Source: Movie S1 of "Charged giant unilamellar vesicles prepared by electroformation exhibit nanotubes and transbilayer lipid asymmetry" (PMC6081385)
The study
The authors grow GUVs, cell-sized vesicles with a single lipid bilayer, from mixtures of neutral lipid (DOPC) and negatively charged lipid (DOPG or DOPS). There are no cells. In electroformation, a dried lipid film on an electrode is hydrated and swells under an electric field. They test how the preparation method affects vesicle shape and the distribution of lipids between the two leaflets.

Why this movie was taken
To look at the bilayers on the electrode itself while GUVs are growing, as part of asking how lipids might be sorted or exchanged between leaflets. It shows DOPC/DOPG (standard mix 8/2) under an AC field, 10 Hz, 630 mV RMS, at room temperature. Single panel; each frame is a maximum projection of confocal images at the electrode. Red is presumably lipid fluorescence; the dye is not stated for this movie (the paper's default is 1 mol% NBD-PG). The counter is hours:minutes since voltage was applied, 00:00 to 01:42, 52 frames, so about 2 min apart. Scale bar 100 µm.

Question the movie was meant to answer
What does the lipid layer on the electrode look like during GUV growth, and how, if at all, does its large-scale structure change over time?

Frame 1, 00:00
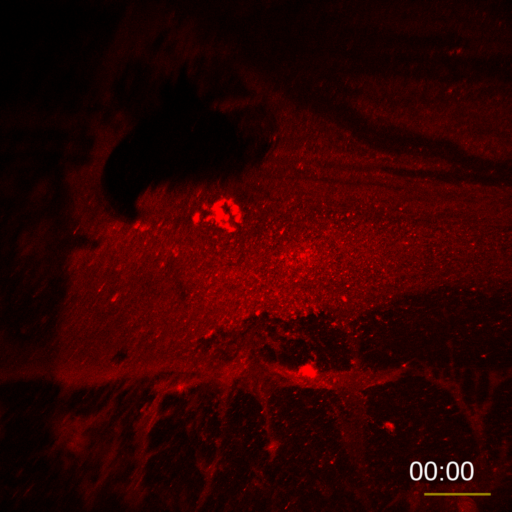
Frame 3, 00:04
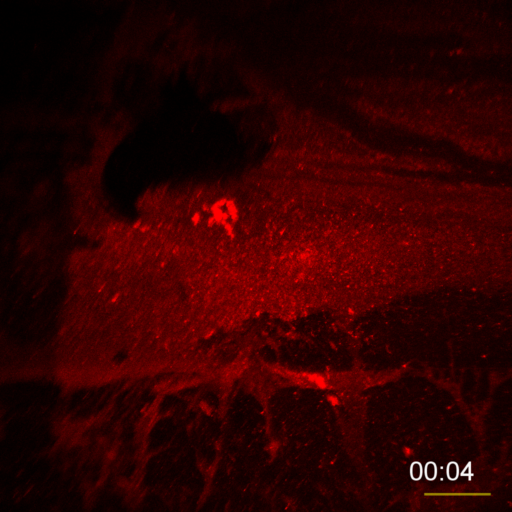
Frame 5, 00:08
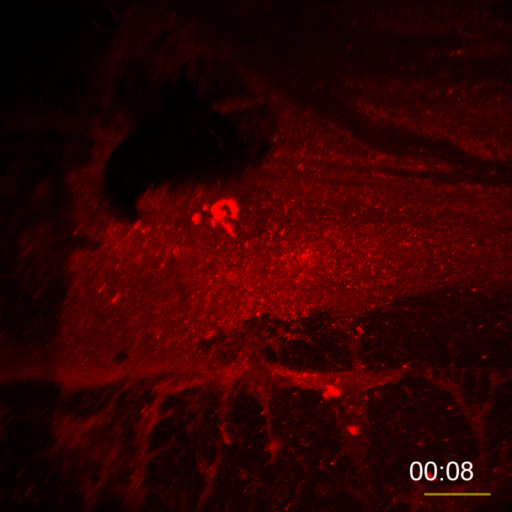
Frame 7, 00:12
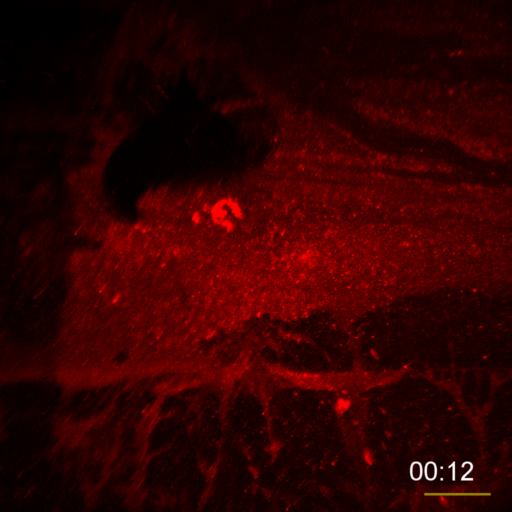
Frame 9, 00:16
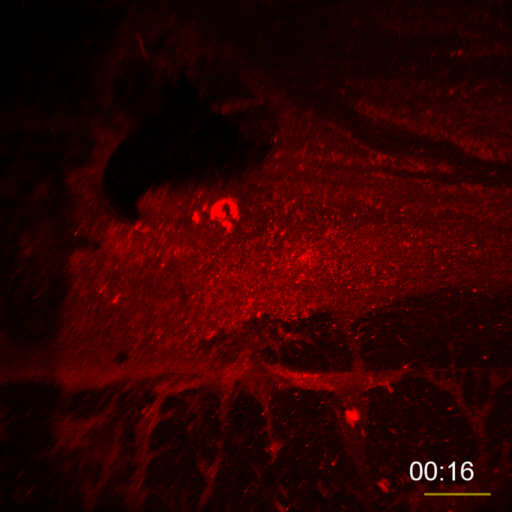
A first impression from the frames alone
Straight parallel lipid lines strengthen slowly in place along and beyond the ridge. Seen: a line that is barely visible at the start becomes a clear, continuous line by the end, and fainter parallel lines appear beside it and along the ridge. They do not drift with the loose lipid, and the rest of the thin coating does not brighten to match. Inference: lipid may be accumulating, rolling up or swelling along scratches or edges of the electrode, where local field, wetting or bilayer spreading differ. If lipid travels along the line from the ridge, this would be a slow directed transport route within a film that otherwise looks fixed. A scan or detector effect is a real alternative, because the lines run almost exactly along the image axis.

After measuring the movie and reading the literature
Straight lipid lines brighten on a fixed electrode
In one movie of giant lipid vesicles growing on an electrode, a few thin, nearly straight lines fixed to the sample slowly brighten over 100 minutes along their whole visible length at once, perhaps because lipid collects or swells at marks on the surface.

What could not be tested comes first: there is one movie of one field, in one channel, as maximum projections. There is no voltage-off control, bare-electrode image or surface topography. The cause of the effect below is therefore inferred.

During electroformation, a hydrated lipid film swells and buds into giant vesicles. The paper uses this movie to show that large film defects do not heal. That agrees with the general look of the film, but thin lines do change. The right-hand line rises from 6.7 to 68 counts above a steady local background, and a second line about 14 um away from 3.3 to 24.4. Along the traced path, 20 of 25 segments gain contrast beyond parallel controls; five do not. Weaker growth runs inside the ridge, so the line is not just an extension of its end.

The lines belong to the sample. Speck correction cuts position scatter from 0.34 to 0.11 px in one line and from 0.36 to 0.14 px in the other. Frame-to-frame scatter is not reduced, so this rests on slow drift. A third line, at upper right and tilted about 2.5 degrees, also grows; a neighbouring one brightens only with its surroundings. A focus change is unlikely: none of 101 nearby specks rises fivefold, while the line rises 6.6-fold.

A slow flow from the ridge is not supported. Four pieces of line have mean rise times of 42-44 min and none shows a trend with distance. Injected fronts of 2 and 4 um/min are recovered; slower ones would not have reached the far end in time, yet it is half risen by frame 18. Fronts of 8 um/min or more are not reliably detected, so fast feeding along the line remains open.

The most likely account is lipid gathering or swelling at scratches, spreading marks or edges. The film coarsens into small round bright objects at the same time. Against a simple local supply, the film beside the line is hardly depleted. The lines are also only roughly straight and parallel. Dye or height changes confined to the line cannot be ruled out.

The paper does not describe this in the text and figures I checked. Fig S9 seems to overlap the field but leaves out the strongest part. Edge-localised electroformation is already known on insulating plates and meshes. What remains new is small: the time course of a few micrometre-wide lines on one ITO electrode.

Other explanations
1. Scan or detector artefact, about 3%. For: nearly on the image axis; frame-to-frame scatter is not lowered by speck correction. Against: follows slow sample drift, crosses about seven rows, and one growing line is tilted about 2.5 degrees.
2. Directed feed along the line from the ridge. No trend of rise time with distance in any of four pieces (rho -0.04, -0.26, +0.26, -0.24; all p>0.5). Injected fronts of 2 and 4 um/min are recovered in 3 of 3 blank bands (rho 0.90-0.99). Fronts of 0.5-1 um/min are not recovered by this measure, but they would reach the far end only at or after the end of the movie, and it is already half risen by frame 18. At 8 um/min recovery is inconsistent (rho 0.23-0.81) and at 16 or more it fails, so fast feed is NOT excluded. Slow front up to 4 um/min: about 3%; faster feed: about 15%.
3. Focus or tilt change, about 7%. Against: 0 of 101 specks rise fivefold. A change in height of the line itself remains possible, since only projections exist.
4. Dye brightness or light-induced change at the line, about 10%. Single channel; not testable.

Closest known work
Nearest opened: PMC4021901 (keyword passages), electroformation on polymer meshes. It states, citing earlier work, that on a planar non-conductive plate vesicles formed only near or at the edge, and that thread geometry shapes lipid distribution and swelling. Same: swelling localised by substrate edges. Differs: macroscopic insulating substrates. Left as new: the measured time course of micrometre-wide lines on ITO with no slow front.
PMC6081385 (opened): the same movie, reported as unhealed defects only.
PMC8622294 (keyword passages): uneven film thickness matters for electroformation; no scratch lines in the passages returned.
PMC13365509 (keyword passages): lipid on high-energy surfaces forms nanotubes whose sections swell into vesicles; no electrode field or linear marks.
PMC12716198 (abstract only): nanocellulose curvature aids vesicle assembly.

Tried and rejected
Row-locked artefact (rejected on slow drift and tilt; frame-to-frame test not supportive). Global brightening. Focus change shared by 101 specks. Slow front, with injected controls: valid at 2-4 um/min, unreliable at 8 or more, and 0.5-1 excluded only from raw far-end timing. My first draft said both upper-right lines brighten; only 1 of 2 gains contrast. Segment tilt search was ambiguous. Flank depletion as source: little seen.

